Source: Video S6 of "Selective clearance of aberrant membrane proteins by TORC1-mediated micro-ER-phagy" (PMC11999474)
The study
The authors ask what happens to aberrant ER-membrane proteins, during normal growth and under stress. Rapamycin is used to mimic nutritional stress. The test protein is Deg1-Vma12-GFP, a misfolded membrane protein that builds up in cells lacking the ubiquitin ligase Doa10.

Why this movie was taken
It is probably a close 3D confocal view of one doa10Δ vps27Δ cell before rapamycin. Vps27 is an ESCRT subunit. Magenta is FM4-64, which stains the membrane of the vacuole (the yeast lysosome). Green, where displayed, is Deg1-Vma12-GFP; related reconstructions alternate views with and without green, and the first and last frames here show only magenta. Two-laser stacks in this series were taken every 5 s; no clock is printed. Scale bar 2 µm.

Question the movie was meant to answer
How do the vacuolar membrane and the GFP-tagged protein behave over time in this cell?

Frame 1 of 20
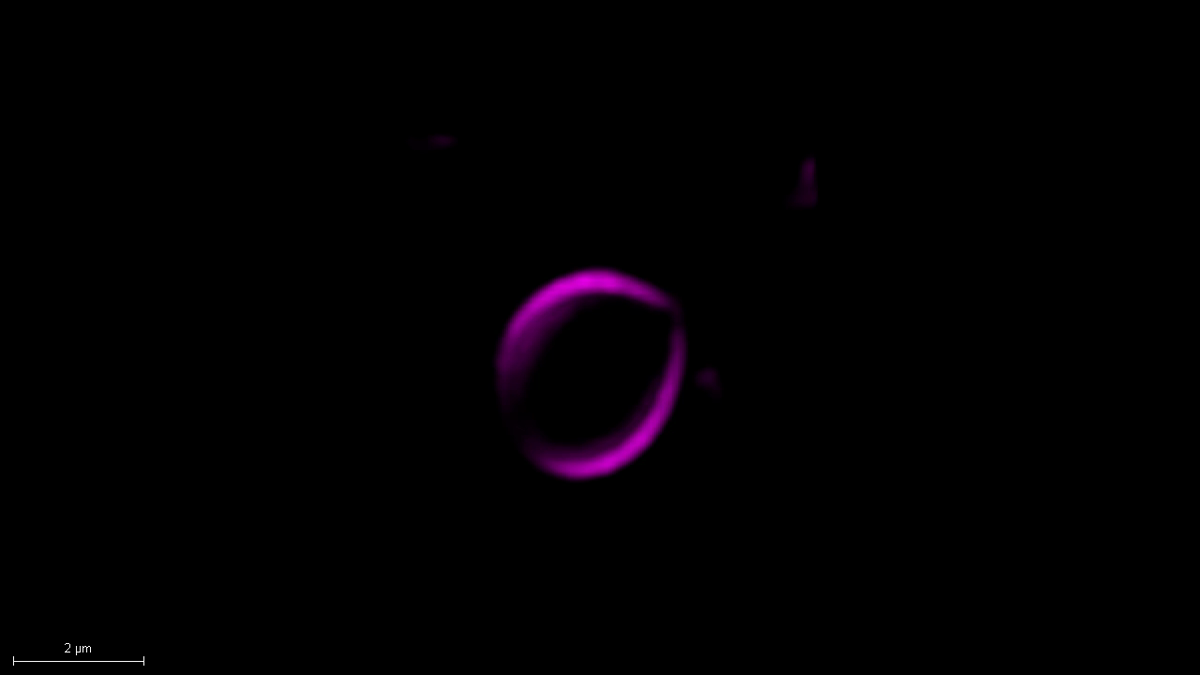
The cell keeps most of its degradative capacity in one large vacuole, the yeast lysosome, and FM4-64, which reaches it by endocytosis, outlines its limiting membrane. The frame shows a single rounded vacuole about 3 µm across with a dark lumen, so the dye sits in the boundary membrane and not in internal vesicles bright enough to see. The cell's own outline and ER are unlabelled.

Normally Doa10 ubiquitinates misfolded ER-membrane proteins such as Deg1-Vma12-GFP for proteasomal destruction. If this is the doa10Δ vps27Δ strain, that route is lost, and without Vps27 the ESCRT machinery cannot sort ubiquitinated cargo properly into endosomal vesicles. The experiment asks whether the surplus protein can still reach the vacuole, and whether the vacuolar membrane itself takes it in. GFP is not displayed here, so the protein's location is still unknown.

The membrane is mostly smooth, but it narrows to an angular, weakly stained corner, and staining also fades along the opposite flank. The corner could be a contact with another organelle, a local membrane domain or the start of a deformation; uneven sampling of a curved surface could also explain the fading. A faint spot just outside may be an endosome. One frame cannot show movement.

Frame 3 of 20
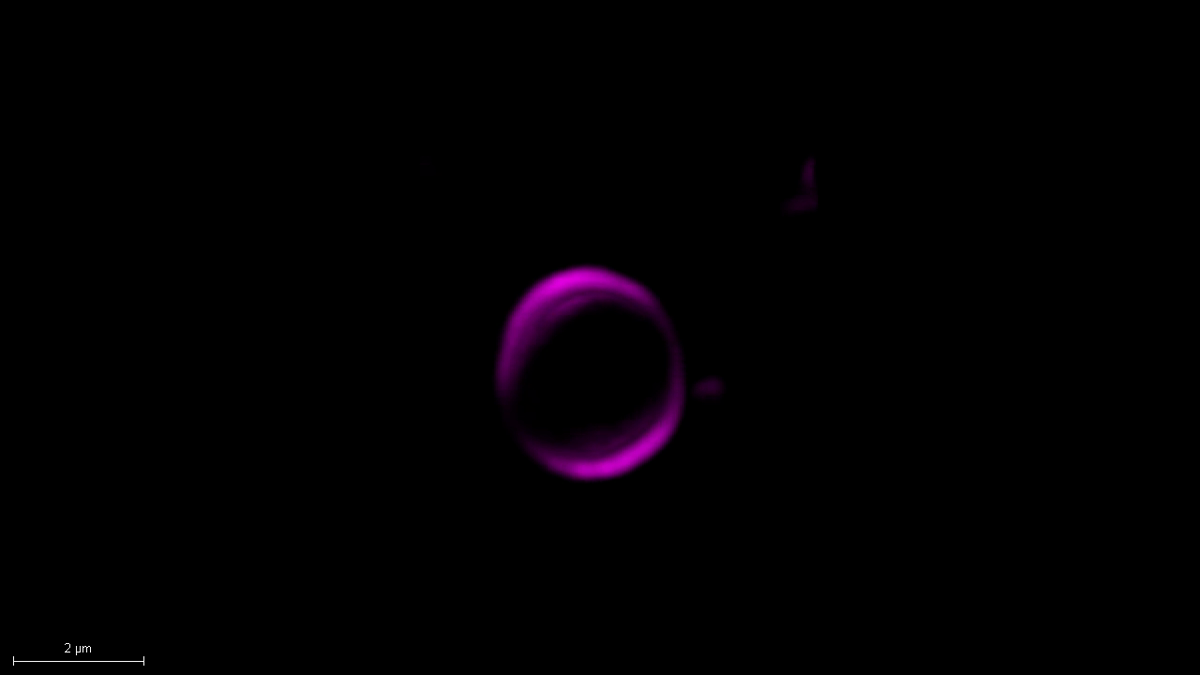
The vacuole is relaxing into a rounder shape: the angular corner softens, then merges into a smooth curve, while overall size barely changes. If stacks are 5 s apart, this took about 10 s. A bend that disappears this fast makes a fixed deformation less likely and suggests a pliable membrane, perhaps released from a push or pull by a neighbouring organelle. A slight shift in the sampled plane or viewing angle could also flatten the outline.

FM4-64 staining stays weak where the corner was, even though the bend has gone, and also on the opposite flank. Paired dim sectors could be lipid domains that take up less dye, but polarised excitation of an oriented membrane dye produces the same pattern, so they are not firm evidence of domains.

The faint body beside the vacuole persists and shifts slightly along it, compatible with an endosome, but it does not visibly fuse. The lumen stays dark, with no resolved internal vesicle, and GFP is still not visible.

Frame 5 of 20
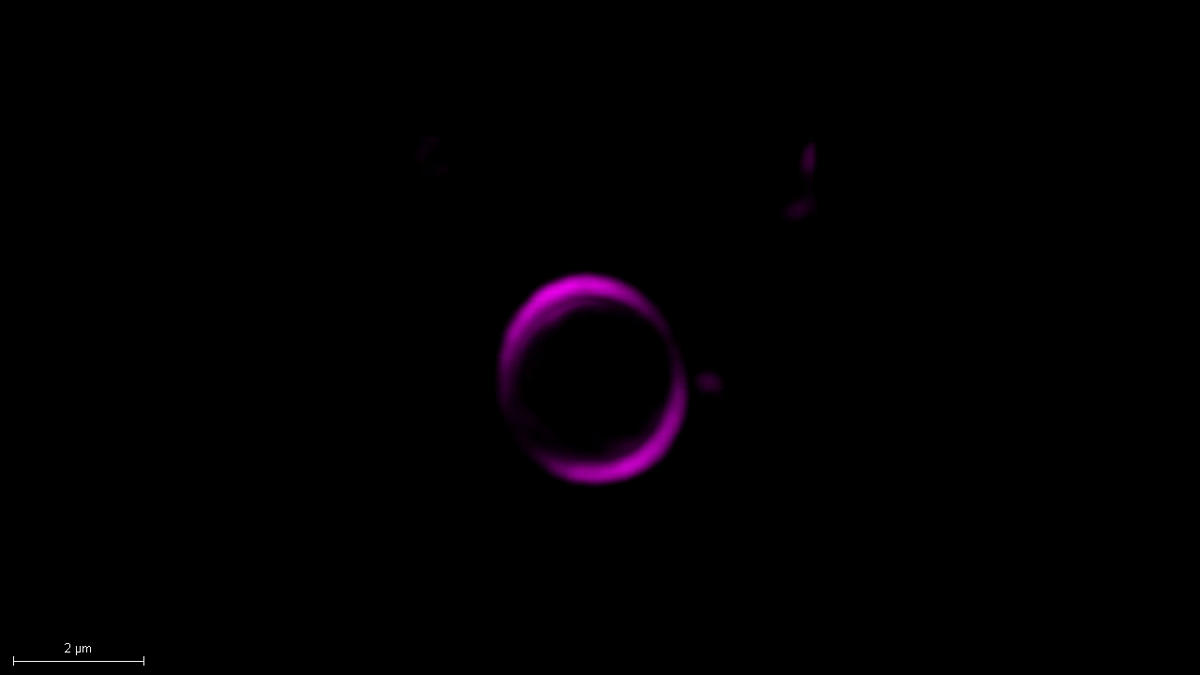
The vacuole holds its size, about 3 µm across, while its membrane keeps flexing gently. A flattened stretch on the side near the faint body rounds out, a blunt bend appears briefly at the opposite lower flank, and the outline is smooth again by the end. With no lasting change in area or shape, there is no sign of fusion, fission or swelling. These small undulations probably reflect thermal motion and jostling by the cytoplasm and neighbouring organelles, so the earlier corner need not have been a specific pull.

The fainter FM4-64 band lining the inner edge thins. It is most likely membrane sloping out of the viewed plane, not material entering the lumen.

The dim sectors keep the same orientation while the outline flexes, which favours polarised excitation over mobile lipid domains, although stable domains remain possible.

The putative endosome stays about 0.2 µm from the vacuole without fusing. It could be loosely tethered or simply confined there. GFP is still not displayed.

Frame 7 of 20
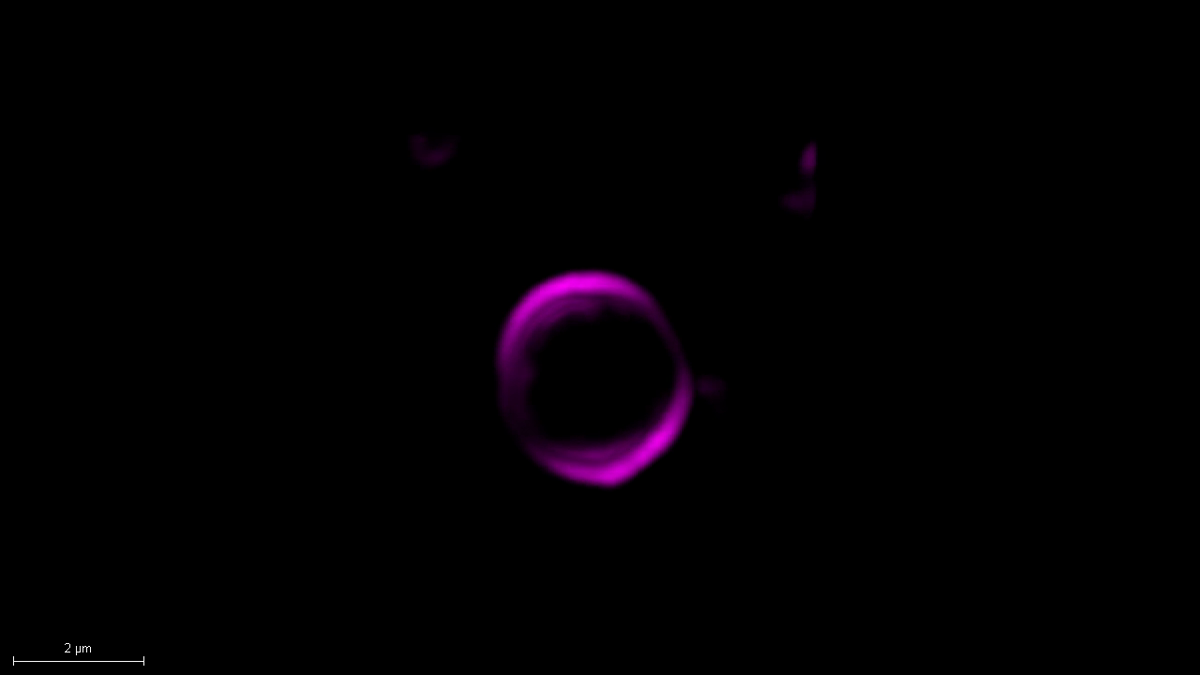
The vacuole becomes slightly angular again without changing size. A blunt bend forms at its lower pole and sharpens over about 10 s (if stacks are 5 s apart), while the membrane on the endosome side of it straightens. Because the bend builds over two steps, sustained pressure or tethering by an unlabelled neighbour, such as the nucleus or a lipid droplet, is somewhat more likely than random flicker, though neither is proven. This corner stains strongly, unlike the first, so bending does not require a dye-poor domain. The dim sectors again keep their orientation.

The fainter FM4-64 band inside the rim broadens and looks layered. Structures at the field's edge also change in brightness, so this is probably more sloping membrane entering the view, not membrane invaginating or cargo filling the lumen.

The vacuole bulges toward the putative endosome, nearly closing the gap, while that body dims. It could be approaching contact or leaving focus; no fusion is resolved. GFP is still not visible.

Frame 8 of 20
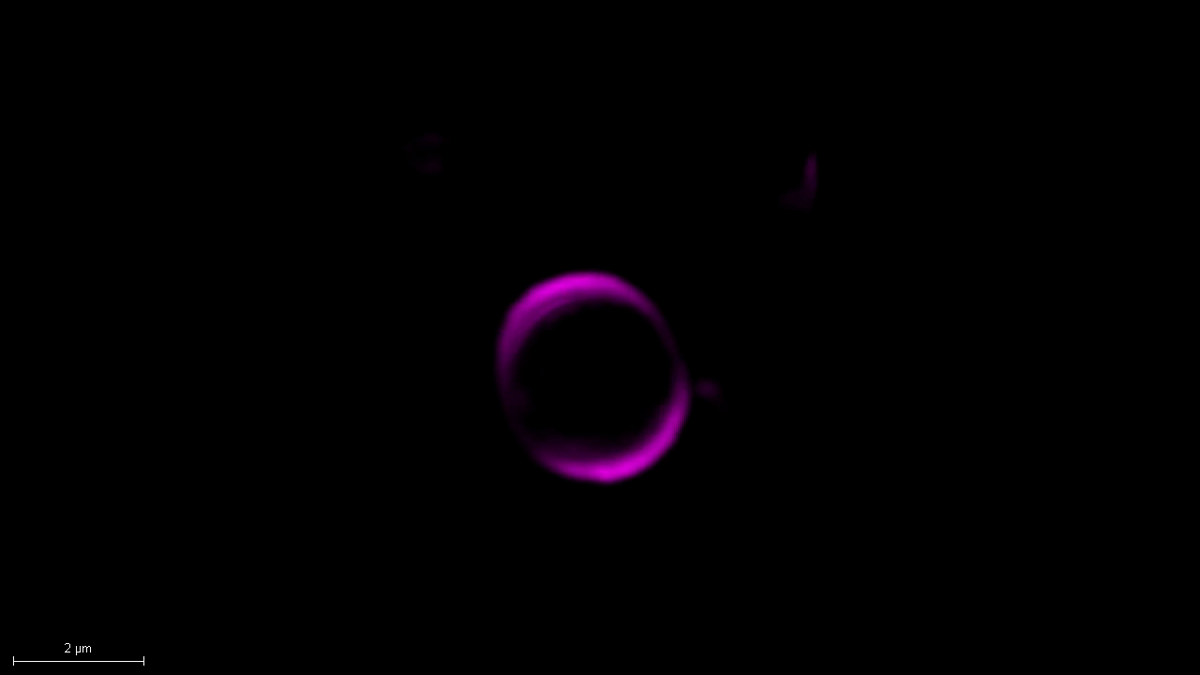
The vacuole relaxes again without changing size. The blunt bend at its lower pole softens within one step (about 5 s), and the straightened membrane beside it curves outward. A slight angle remains, but such quick release weakens the earlier case for sustained pressure or tethering; transient jostling of a pliable membrane now explains it at least as well. A shallow angle also returns on the upper flank, far from the putative endosome, close to where a sharper shoulder stood two steps ago and vanished one step later. Bending is therefore not confined to one contact site, and it comes and goes at more than one place.

The layered FM4-64 band inside the rim mostly disappears as neighbouring structures dim too. Material that had entered the lumen would be unlikely to clear so fast, so this supports sloping membrane leaving the sampled depth.

The putative endosome persists, slightly more compact, across a narrow gap. It has neither fused nor left, which fits loose docking or confinement. The dim sectors keep their orientation, and GFP is still not visible.

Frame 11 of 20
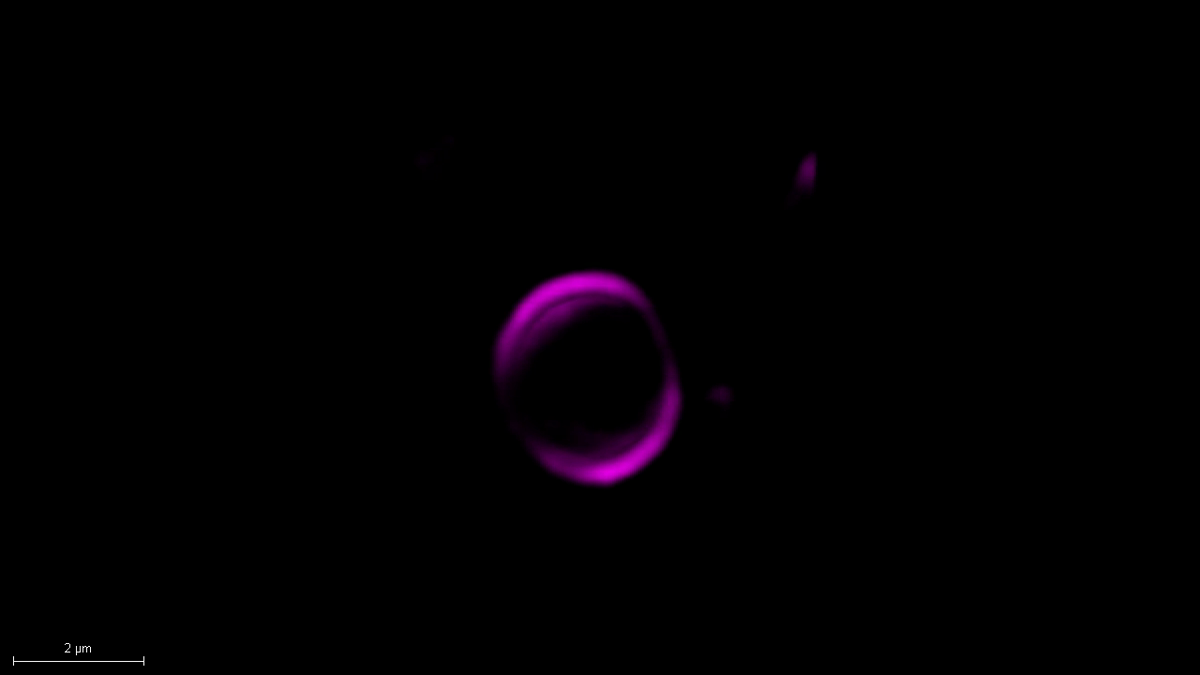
The vacuole and the putative endosome move apart without fusing. Their gap widens at each step, from about 0.1 to 0.5 µm, as the small body moves outward by about 0.2 µm and the facing vacuolar membrane draws back by roughly half as much. This weakens the earlier idea of stable docking: the body is more likely diffusing nearby, or held only by a loose, extensible tether.

The bend at the vacuole's lower pole sharpens again, then softens but persists. Its return at the same place suggests a local constraint, so the previous note went too far in favouring random jostling. An unlabelled neighbour may press there repeatedly. The flank facing the small body also straightens, while overall size hardly changes.

The FM4-64 band inside the rim returns, and a thin dark line now partly separates it from the rim. Sloping membrane still seems likeliest, though a shallow fold is possible; nothing detaches into the lumen. The dim sectors keep their orientation, and GFP is still not visible.

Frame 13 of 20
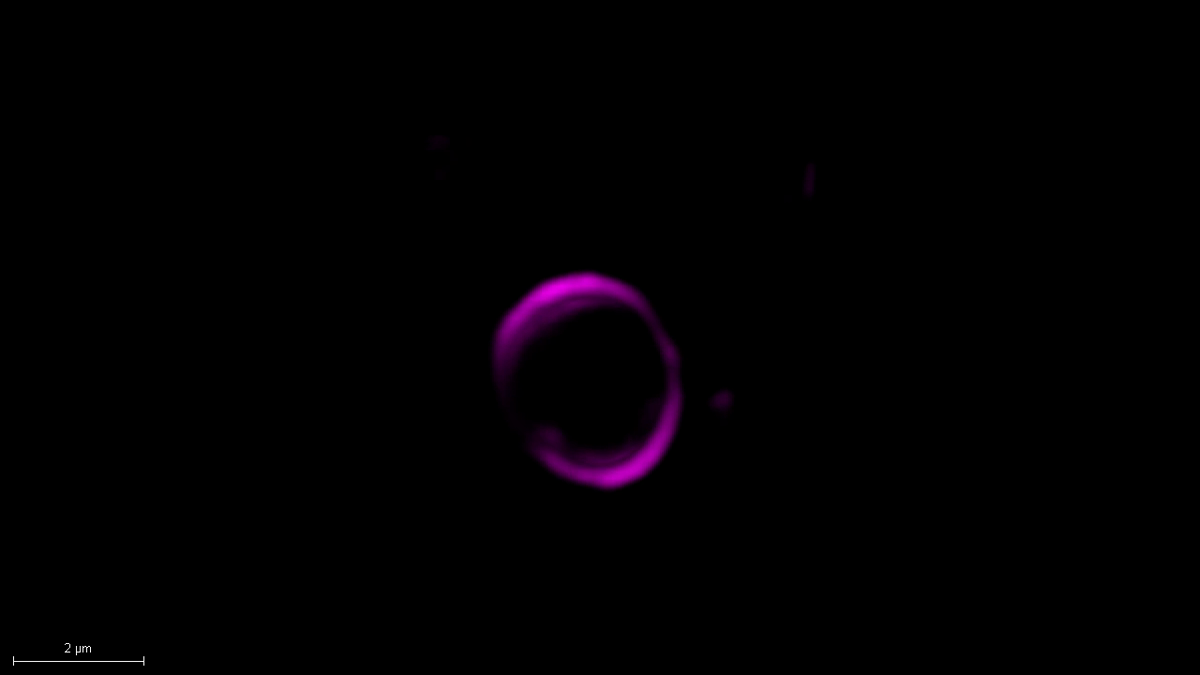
The vacuole gains its first discrete FM4-64 structure on the lumen side of the membrane. A patch juts inward near the lower pole, then within one step becomes a rounder knob, about 0.4 µm wide, roughly 0.4 µm further along the membrane toward the dim sector. It appears while the lower inner band thins, so sloping membrane alone, the explanation favoured so far, accounts for it less well. It could be a small invagination, as in microautophagy, or a vesicle inside the lumen. A stained body above or below the vacuole could also project there. It still touches the rim, and neither a neck nor scission is resolved. A fainter inward patch also appears on the flank facing the putative endosome.

That flank develops a slight kink, and the lower-pole bend softens then returns, supporting a local constraint. Overall size is unchanged. The putative endosome stays about 0.5 µm away, so it did not deliver the knob by fusion. Without GFP displayed, the knob's cargo is unknown.

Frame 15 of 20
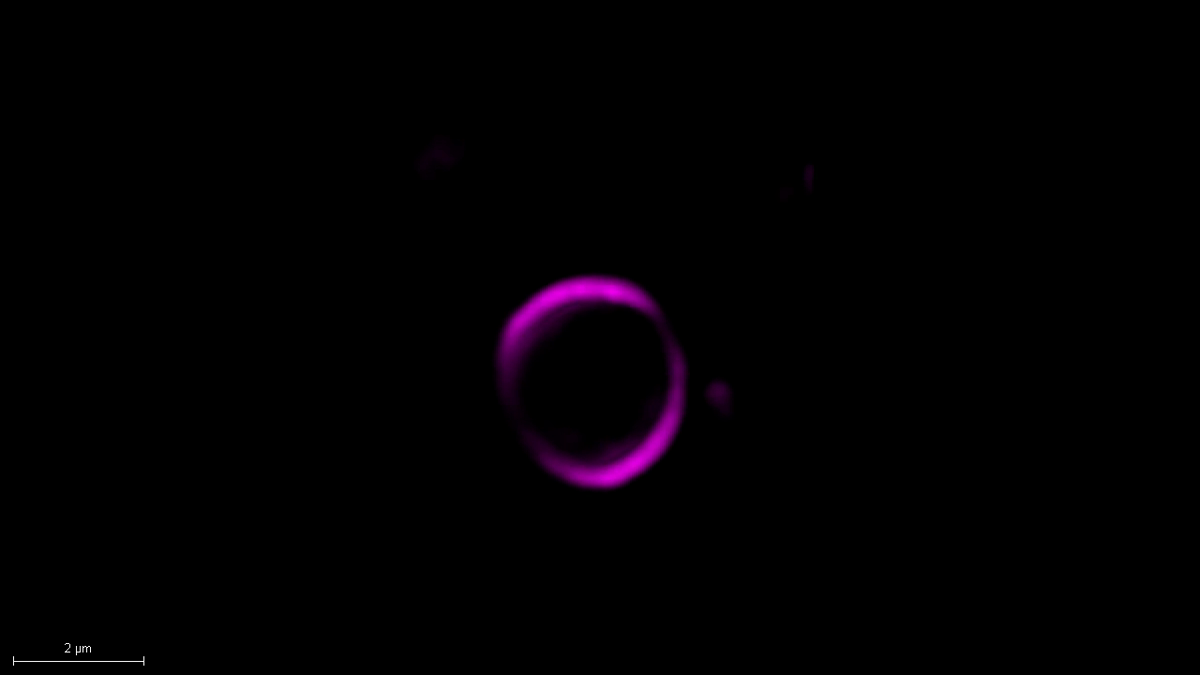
The vacuole does not keep the inward knob seen earlier. The knob blurs and fades where it stood, leaving only a trace after two steps (about 10 s), while faint rim staining beside it becomes more continuous. This fits a shallow fold flattening back into the boundary membrane, or a curved patch or outside body leaving the sampled depth. The inner FM4-64 band also thins on the opposite side, which favours a change in sampling. No neck closes and no vesicle is seen drifting into the lumen, so the case for completed microautophagy weakens, although a released vesicle could have moved out of view.

The membrane facing the putative endosome loses its kink. The lower-pole bend persists through both steps, hardly blunter, which is longer than random flicker would usually hold it and again favours a local constraint. Overall size is unchanged. The small body appears larger and brighter with a short tail, and its gap narrows to about 0.4 µm, so it is hovering nearby rather than steadily leaving. GFP is still not visible.

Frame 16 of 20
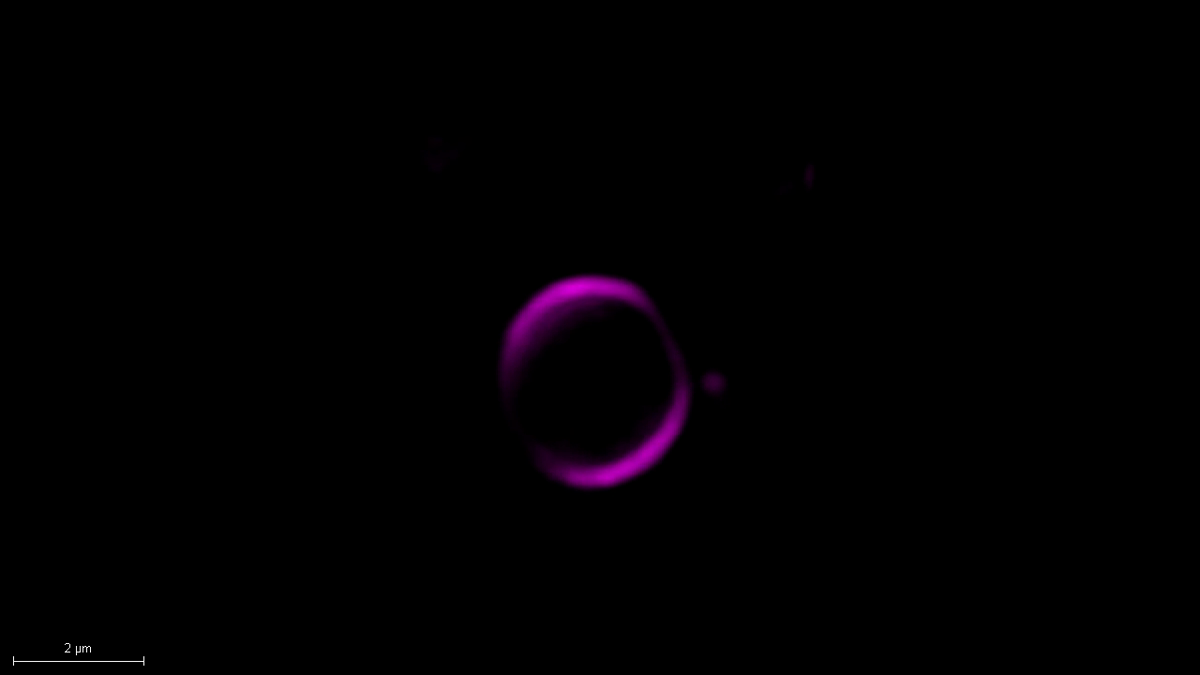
The vacuole flexes again without changing size. Its upper flank, within one dim sector, flattens into a straight stretch about 0.4 µm long ending in a blunt shoulder, as it did while the putative endosome was drawing away. The membrane nearest that body bulges outward slightly. Flattening on one side with bulging beside it, at nearly constant outline, is what a pliable membrane around a fixed volume would do. An unlabelled neighbour may press on the flattened stretch, though a small tilt could contribute. The lower-pole bend, which had held for three frames, relaxes in the same step.

The last trace of the inward knob is gone, and the lumen is dark with no free vesicle. This further weakens completed microautophagy but cannot separate a flattened fold from a structure that left the sampled depth. The inner FM4-64 band broadens on the upper side only, again fitting sloping membrane.

The putative endosome loses its tail, becomes round and moves about 0.2 µm, narrowing its gap to roughly 0.2 µm. The tail was therefore transient, and the body still hovers without fusing. Both dim sectors persist, slightly fainter along with the rest of the rim, and GFP is still not visible.

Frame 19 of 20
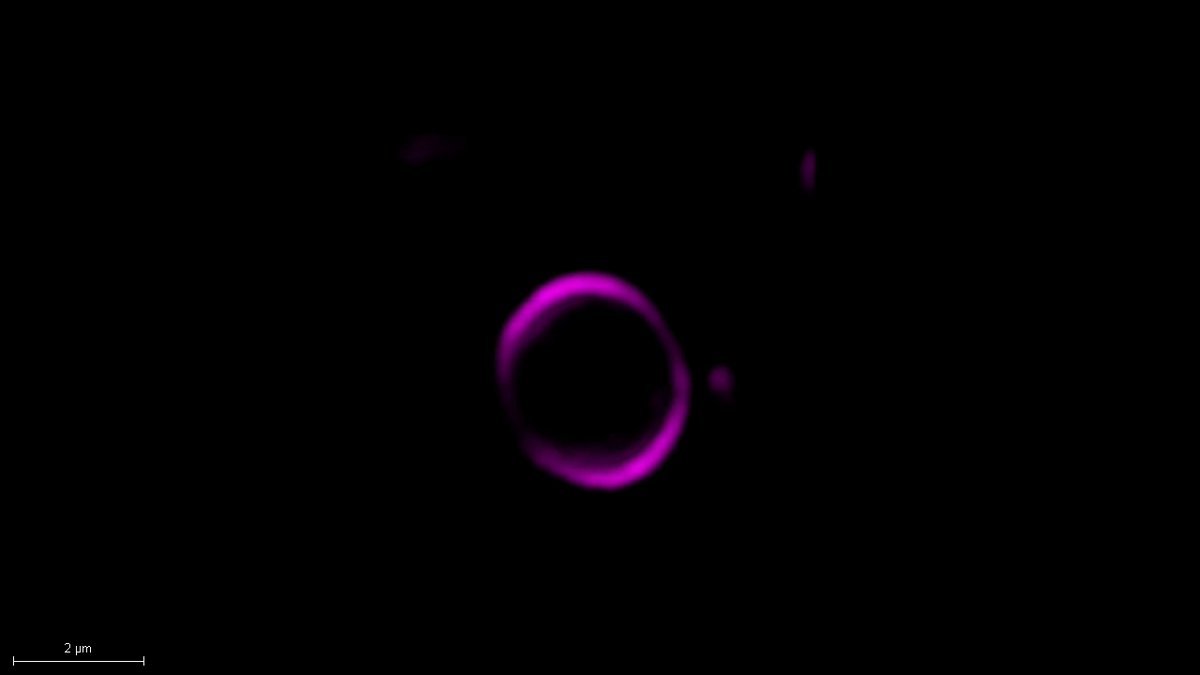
The vacuole recovers its rounder outline without changing size. The straight upper flank and its shoulder soften into a curve within one step, so whatever flattened them did not last. The lower-pole bend returns, softens, then forms again at nearly the same place, which strengthens the case for a recurring local constraint there, probably an unlabelled neighbour.

The main new feature lies in the lumen, on the endosome-facing flank. A faint inward patch blurs out from the rim, then one step later stands off it as a weak, separate body across a dark gap, then lies closer to the rim again. Similar faint patches were present on this flank when the lower knob appeared. A vesicle, an invagination tip or deeper membrane seen past the rim could each look like this; no neck is resolved.

FM4-64 faintly bridges both dim sectors. Each had been bridged at times before, so dye is present there, which argues against domains that exclude it, and no new dye need have arrived. The inner band splits into thin arcs parallel to the upper rim, then fades. Arcs that follow the rim fit sloping membrane sampled at several depths better than a fold.

The putative endosome dims, then brightens about fourfold with a short tail, most likely by moving in depth, and its gap widens again to about 0.3 µm. It still hovers without fusing; GFP is not displayed.

